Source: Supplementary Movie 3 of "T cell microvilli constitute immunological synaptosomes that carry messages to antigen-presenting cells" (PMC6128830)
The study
The authors look at microvilli, the thin finger-like projections on the T cell surface, and ask what happens to them when a T cell meets antigen.

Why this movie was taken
It follows a microvilli probe and the T cell receptor (TCR) together in live cells. Activated CD4+ T cells (blasts) from OTII TCR transgenic mice, whose receptor recognises an ovalbumin (OVA) peptide, express V5G, a GFP fusion of the membrane protein Vstm5 that the authors use to mark microvilli. TCRβ is stained with an Alexa594-labelled H57 Fab fragment. Cells are placed on a planar lipid bilayer carrying OVA323-339/I-Ab and the adhesion molecule ICAM-1, in place of an antigen-presenting cell. Imaging is by TIRF microscopy, which shows only a thin layer next to the bilayer. Three panels show the same field: left, V5G (green); middle, TCRβ (red); right, merged (overlap yellow to orange). One frame every 15 s; the printed clock (read as min:s, relative to the start of cell spreading) runs from 01:00 to 17:30. No scale bar is visible in the frames seen.

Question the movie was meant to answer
Where are the V5G and TCRβ signals at the contact surface, and how does each change over time after the cell lands?

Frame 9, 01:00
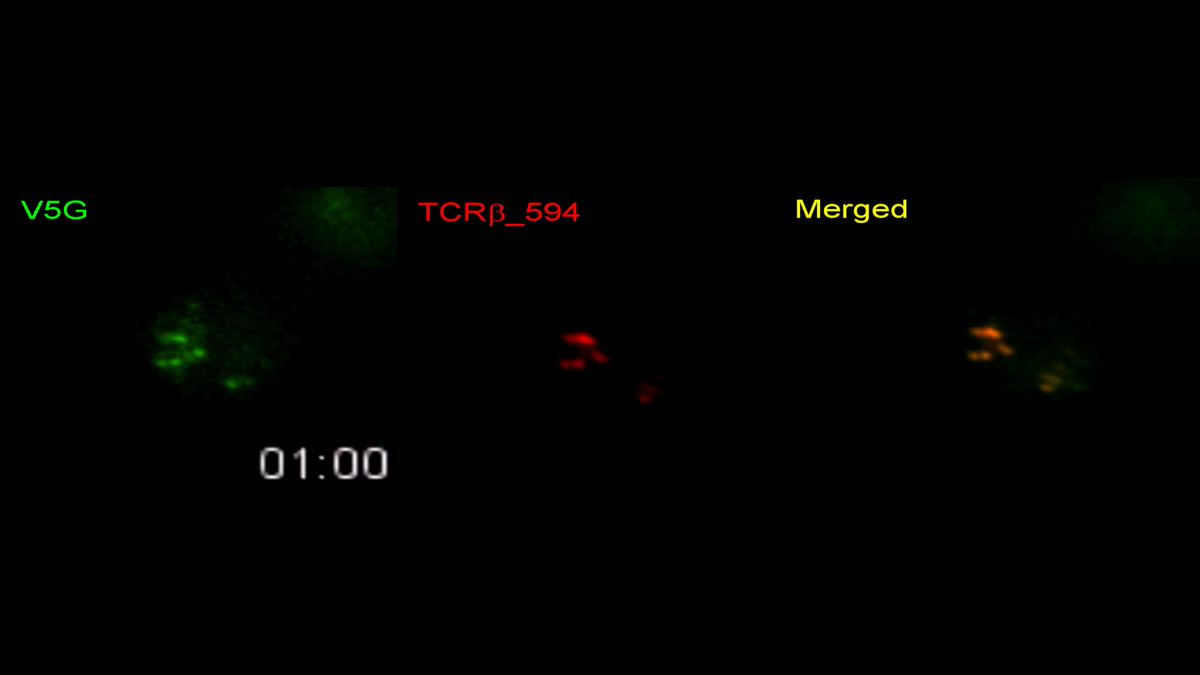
A CD4+ T cell is making early, shifting touches on a surface that imitates an antigen-presenting cell: its OTII receptors can bind OVA peptide on I-Ab, while its integrin LFA-1 can grip ICAM-1. T cells carry many actin-supported microvilli, and in other T cells TCR is concentrated on these projections before antigen is met (PMC8222282). Normally, bound TCRs gather into signalling microclusters, the cell spreads by actin polymerisation, and actin flow then carries the clusters inward to build a central synapse. The movie asks whether the microvillar membrane marked by V5G travels with the TCR through this process or parts from it.

The cell first hovers as a V5G haze, then touches at separate points. Not every touch lasts: at 00:45 it also contacts the bilayer at lower points that are gone by 01:00, when a second group appears to the other side. This looks like probing, with brief contacts lost and a few kept. At one minute TCRβ is confined to a few short clusters in two groups, and most coincide with V5G spots, as expected if receptor-bearing microvilli tips make the contacts. (The separate V5G panel runs one time point, 15 s, ahead of the TCRβ and merged panels, so the markers are compared at matched times.) Co-clustering at ligand-bound sites, or simply closer membrane there, could also produce the overlap. A few faint V5G spots lie in the haze with little TCRβ. No central accumulation exists yet. A neighbouring cell shows only diffuse V5G, so it probably has not made close contact.

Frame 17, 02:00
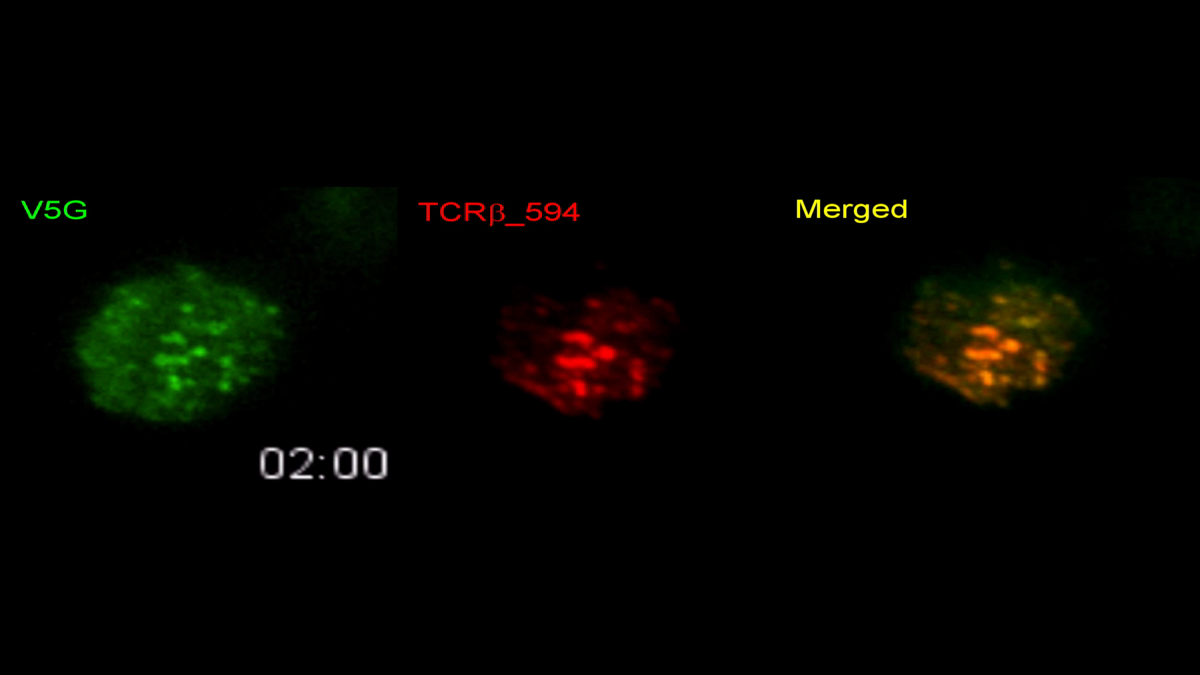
The T cell has gone from touching at points to spreading, laying a broad, roughly round sheet of membrane on the bilayer within a minute. It first adds to the original contacts, then pushes outward in all directions, joining the two early groups in one footprint. In other T cells, TCR signalling drives this by activating LFA-1 and Arp2/3-dependent actin polymerisation, which probably happens here too.

The earliest V5G/TCRβ clusters on the larger side stay almost in place while membrane advances around them, suggesting they are anchored by peptide-MHC and are not yet being swept inward. New clusters carrying both markers form around them, while dimmer TCRβ clusters now reach toward the edge. Membrane settling closer to the bilayer could account for some of this brightening. V5G also forms a continuous veil, so the probe is not confined to microvilli tips. At matched times the veil extends only slightly past TCRβ, leaving about a tenth of the V5G area without receptor; the leading membrane may hold fewer clustered receptors for a moment. The two markers have not separated within the bright clusters.

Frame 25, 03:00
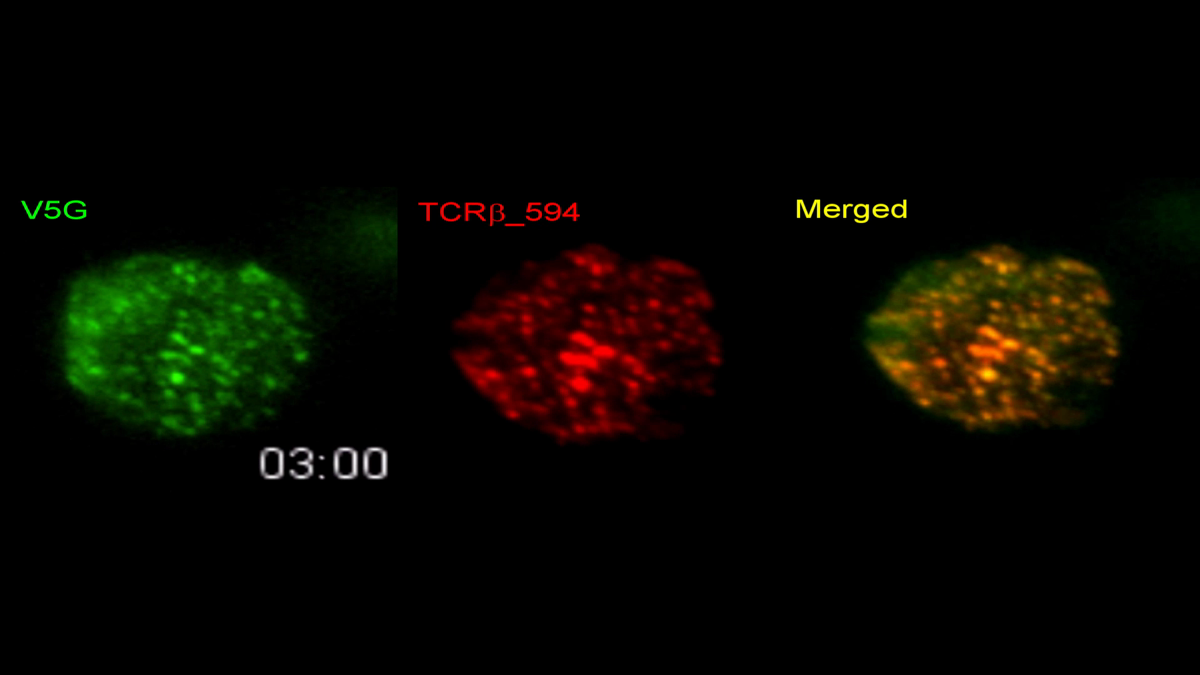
The T cell is still spreading fast, now while assembling many new TCR clusters across the contact. Its footprint roughly doubles in this minute, with uneven advances along the margin, probably through local actin-driven protrusion and LFA-1 adhesion. TCRβ puncta, sparse outside the centre a minute ago, now fill most of the footprint. As membrane reaches fresh OVA/I-Ab, new microclusters probably form there, although closer apposition could also brighten existing receptors.

The founding clusters hold their arrangement, so the centre is not yet being gathered. Clusters around them, however, start to drift inward from about 02:30, carrying either marker, even as the edge advances. Spreading and inward flow thus overlap, as expected when actin polymerises at the margin and flows back beneath the membrane.

V5G still overlaps many TCRβ puncta, but in unequal proportions: one founding cluster becomes compact and V5G-rich, while its larger neighbours stay TCRβ-dominated. V5G also forms a bright peripheral veil with few TCRβ clusters on one flank, while its diffuse signal thins nearer the centre. The markers share sites without being interchangeable; no sustained separation is evident.

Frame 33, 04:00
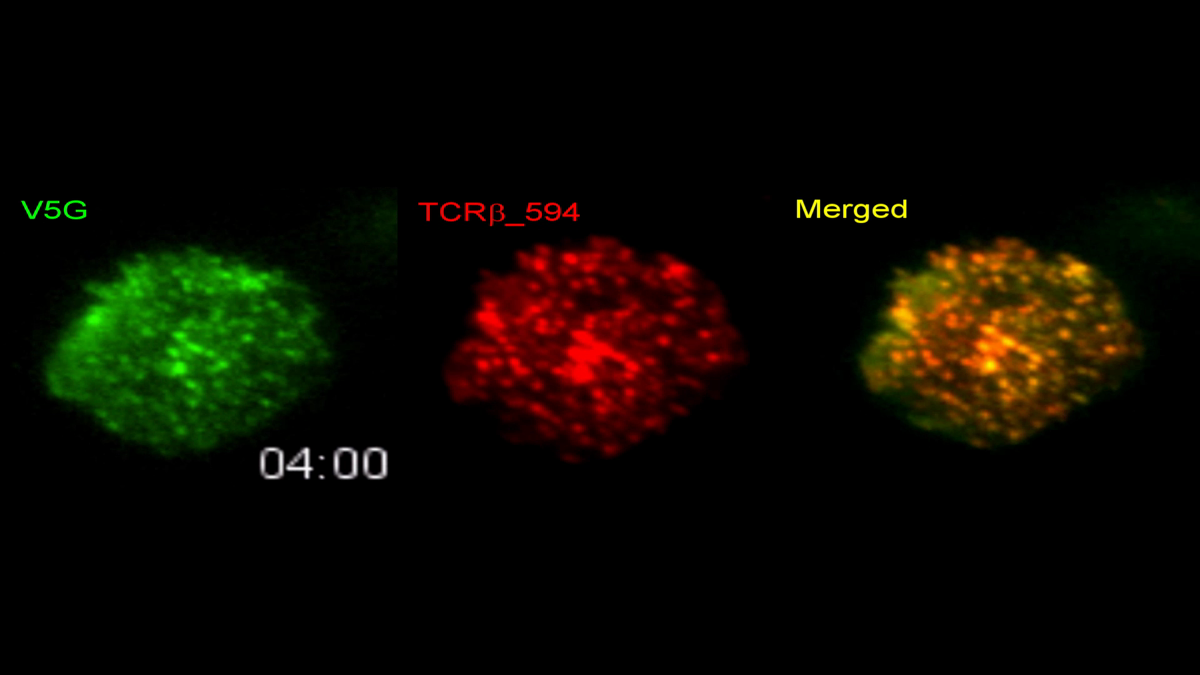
The T cell is beginning to draw its central TCR clusters together while still adding receptor-rich contact at its edges. Clusters between the centre and the edge now move inward by about a tenth of the contact radius per minute, and V5G and TCRβ puncta move at similar speeds. This is probably actin flow carrying receptor and microvillar membrane together. The four or so central TCRβ clusters appear to close most of their gaps between 03:45 and 04:00, becoming one lobed patch. V5G, not saturated there, still shows the same clusters as separate spots, with one lower cluster moving toward the others. They are therefore approaching each other rather than already fused, and TCRβ saturation makes the patch look more solid.

At the flank where V5G formed a veil with little TCRβ, receptor now becomes abundant: a faint TCRβ patch appears by 03:15 and a bright cluster forms near the margin by 04:00. V5G brightens in this cluster over the same interval and TCRβ trails it by only about 15 s, so membrane probably arrives first and the two then concentrate together. The cell also fills a marginal notch in its TCRβ footprint and pushes out modestly elsewhere.

V5G shares the centre with TCRβ as matching puncta and stays broadly distributed. The markers differ in proportion, but have not parted.

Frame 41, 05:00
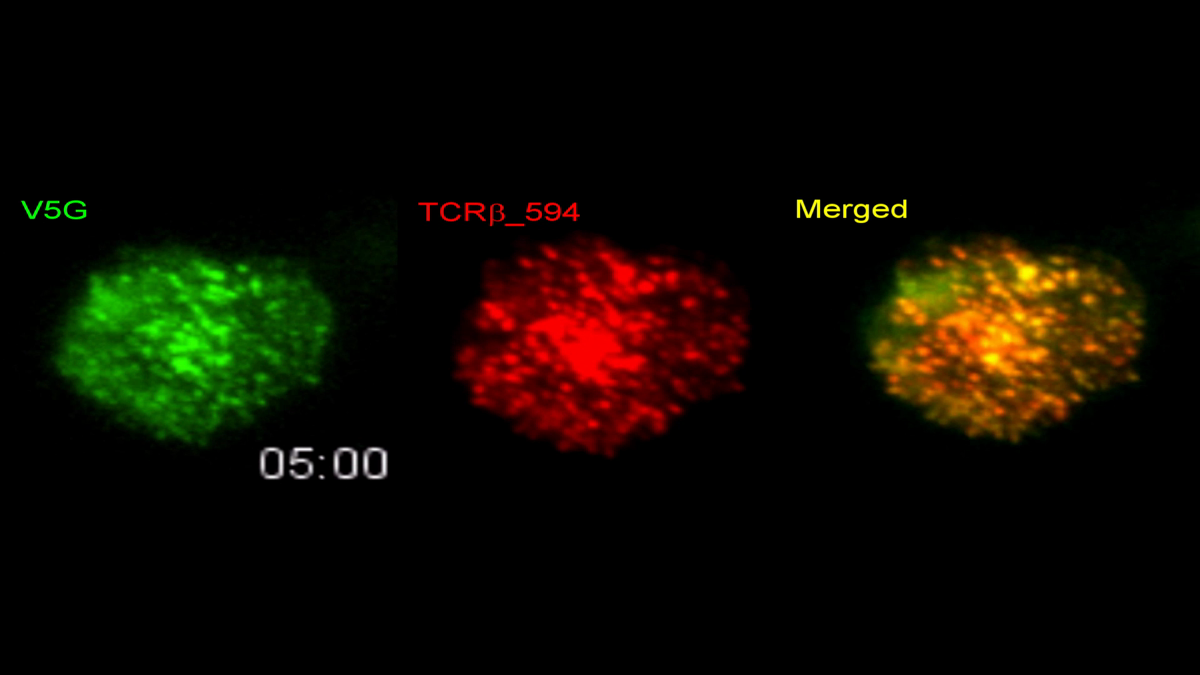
The T cell finishes spreading and turns to gathering receptor: its central TCRβ patch grows into a larger mass that looks like an early central supramolecular cluster (cSMAC). Scattered puncta beside the patch first condense into a compact cluster by about 04:30, then bridge to it and merge by 05:00. Clusters midway to the edge move inward at a little over a tenth of the contact radius per minute, which supports capture by transport, initially probably actin flow and then dynein on microtubules, as in other T cells (PMC4923147).

The mass is less solid than it looks. V5G brightens at the centre over the same minute, and because it is not saturated it still resolves separate puncta and short streaks; the TCRβ clusters may be similarly packed rather than fused. One newly captured arm is bright in TCRβ but weak in V5G, so the proportions do vary.

The footprint still grows slightly, peaks near 04:30 to 04:45, then begins to draw back, as adhesion and contraction probably begin to balance protrusion. Away from the centre, puncta also coalesce into a bright cluster carrying both markers, so gathering is not only central. V5G still accompanies TCRβ, while one flank remains V5G-rich and TCRβ-poor.

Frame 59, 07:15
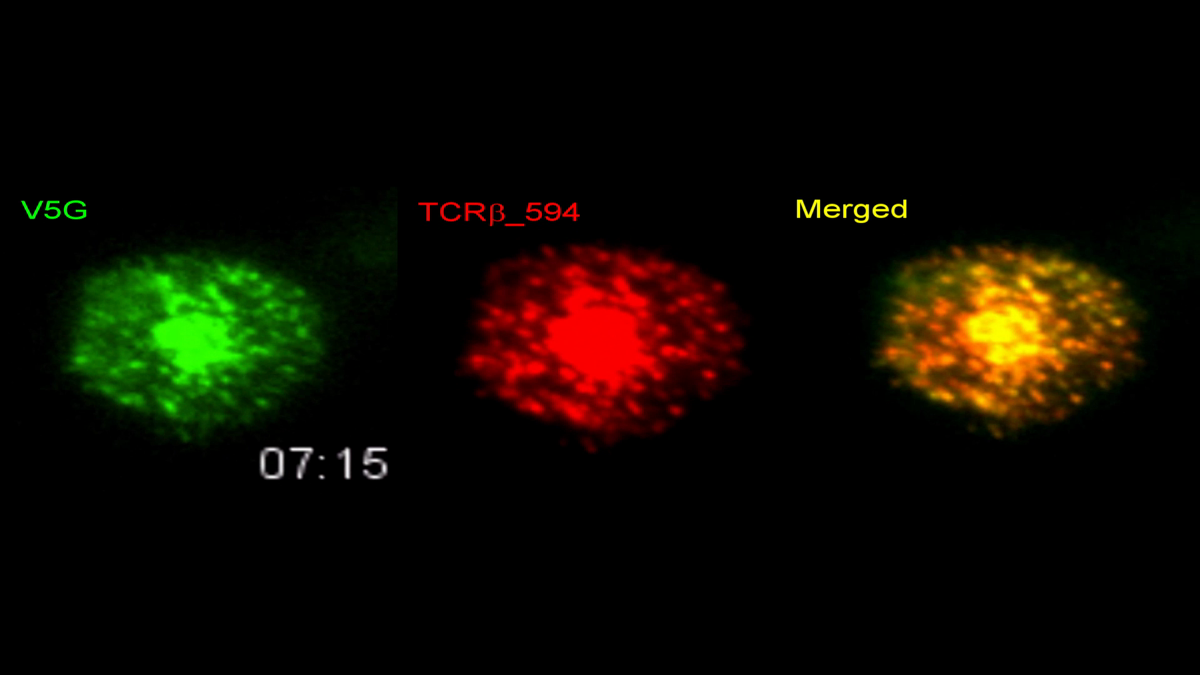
The T cell now builds a true cSMAC-like centre from both markers together. The TCRβ mass enlarges quickly until about 05:45 by absorbing adjacent clusters, then mainly fills its gaps and rounds up by 06:30. V5G brightens at the centre through the same interval: its puncta crowd into a curved, gapped group by about 06:00, then fuse into a bright, ragged-edged mass by 07:15. V5G seems to follow because TCRβ saturates earlier; when the two are compared at equal puncta brightness, their central areas match from about 05:30. There is thus no clear sign that microvillar membrane arrives minutes after receptor, and the smaller V5G core mostly reflects its lower display level.

Puncta of both markers midway to the edge move inward at about the same speed, still roughly a tenth of the contact radius per minute. Microvillar membrane is therefore probably being carried in with bound receptors, by actin flow and dynein, although folding or closer apposition of central membrane could also brighten both signals.

The diffuse V5G veil on the receptor-poor flank fades, and the footprint contracts by about a tenth, fitting a shift from spreading to inward transport. Puncta carrying both markers persist outside the centre, so the outer contact still holds, and may still be making, receptor clusters.

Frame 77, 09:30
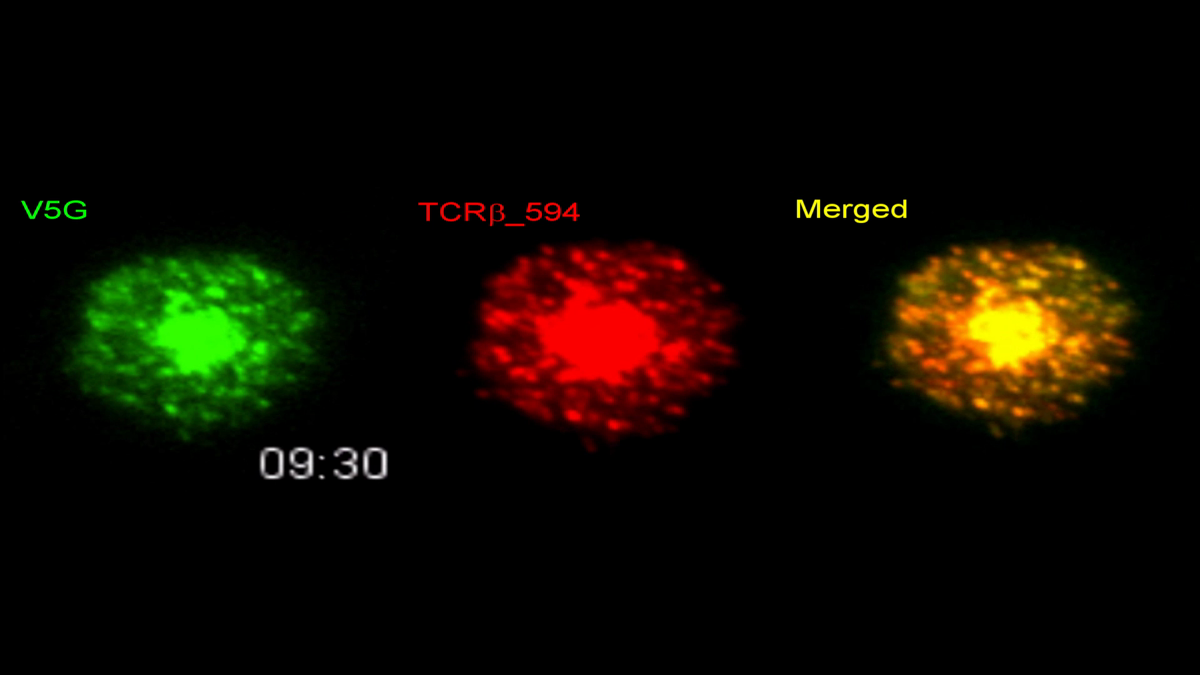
The T cell keeps feeding its cSMAC from the surrounding contact, and V5G now fills the core more evenly. TCRβ clusters that formed an arc beside the mass at 07:15 are pulled in by about 08:15, closing most of the gap, though V5G still shows small gaps there for another half minute. On another side, separate puncta join into a streak pointing toward the centre, which then shortens and largely disappears as the mass extends there by 09:30. Such radial streaks fit clusters dragged inward along actin flow or microtubules, though local merging could look similar. Transport is slowing: puncta near the core now move inward at about half their earlier speed, in both markers alike. Drag from LFA-1 bound to ICAM-1 could contribute, since integrin engagement slows actin flow in other T cells (PMC5778112).

V5G's ragged central mass becomes more solid, and its overlap with TCRβ changes from patchy to nearly uniform. TCRβ dominates only on one side of the core, where V5G is about a quarter weaker relative to receptor than on the opposite side. That bias has been present since about 04:00 and could be biological or come from uneven illumination in the two channels. The footprint holds its size, and many outer puncta persist with both markers. Central delivery therefore continues without emptying the periphery, and the markers still show no parting.

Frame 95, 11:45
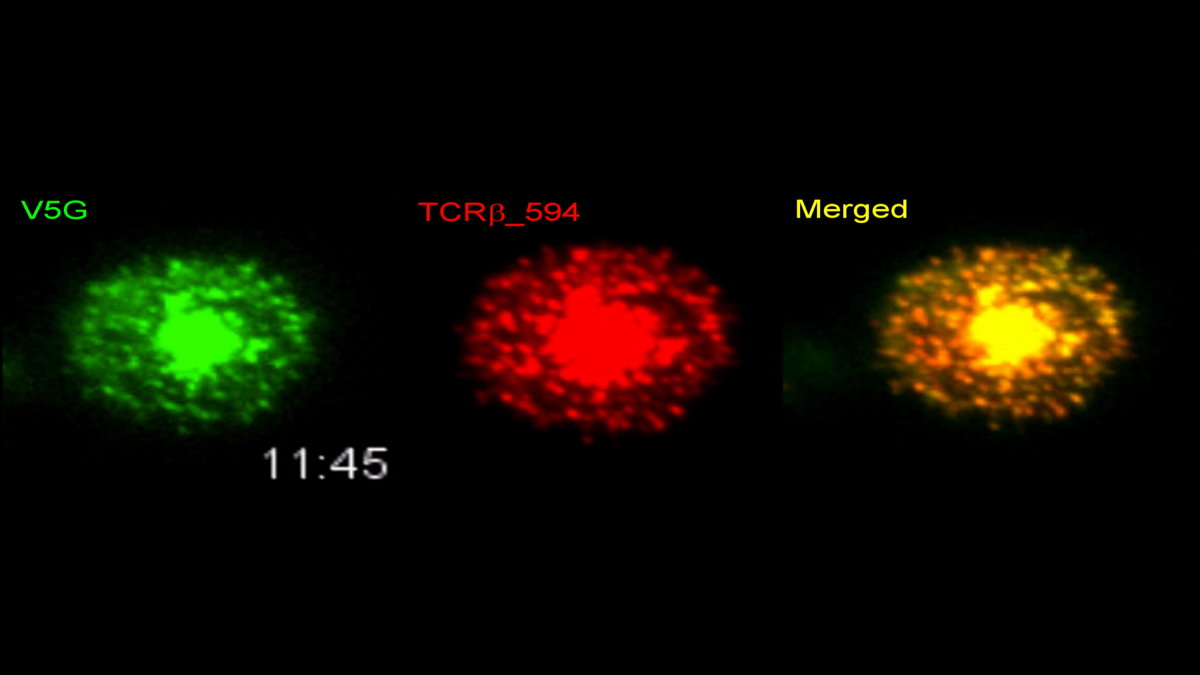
The T cell now has a mature-looking synapse that is still being fed slowly: its cSMAC-like core grows only slightly, while receptor rearranges along its edge. The TCRβ lobe on one side of the core broadens from a narrow tongue into a rounded bulge, probably by absorbing adjacent clusters. A satellite cluster on another flank enlarges but remains partly distinct at 11:45. V5G marks both the lobe and the satellite, so microvillar membrane still appears to accompany receptor to the core's border.

The nearly stable core does not prove that delivery has stopped: saturation hides further accumulation, and receptor internalisation or shedding, known at other T cell synapses, could balance arrival. Puncta beside the core in fact keep moving inward, at about 6 to 7% of the contact radius per minute in both markers, while those near the edge hardly move. The footprint holds its size, and outer puncta stay about as numerous, most of them still carrying both markers. New clusters therefore probably appear in the outer contact as inner ones leave. The markers still do not part. A faint V5G haze without detectable TCRβ appears beside the cell by 11:00, probably a neighbour whose membrane is not yet in close contact.

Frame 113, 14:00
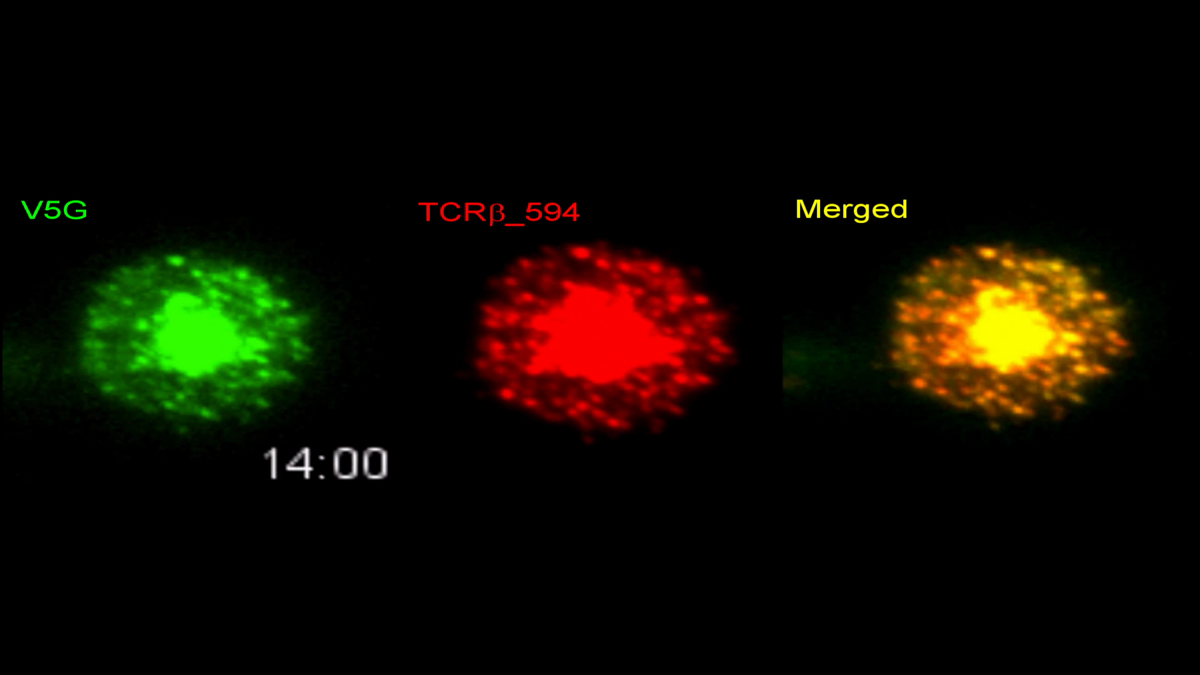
The T cell widens its cSMAC by gathering clusters from several sides. The partly distinct TCRβ satellite stays separate at 12:00, touches the core by 12:30 and looks fused by 13:15, leaving a pointed extension. Receptor clusters on the opposite flank then meet the core by 14:00, giving an angular mass. This piecemeal capture fits continued inward transport, probably by actin flow and dynein; puncta beside the core still move inward, though more slowly than before. Some of the apparent fusion is TCRβ saturation: V5G, less saturated on these flanks, still shows separate spots beside the core at 14:00, so some clusters are packed against it rather than merged into it.

V5G's core fills in its lobe and enlarges by about as much, in proportion, as TCRβ's. On the newly captured flanks V5G brightens at the same time as TCRβ but stays below saturation, so they look TCRβ-dominated without clearly lacking microvillar membrane. The centres still coincide, and the markers do not part.

The footprint draws in by several per cent, probably as contraction outweighs protrusion. Outer puncta, many still carrying both markers, thin out in places but persist, so the periphery remains a possible source of receptor.

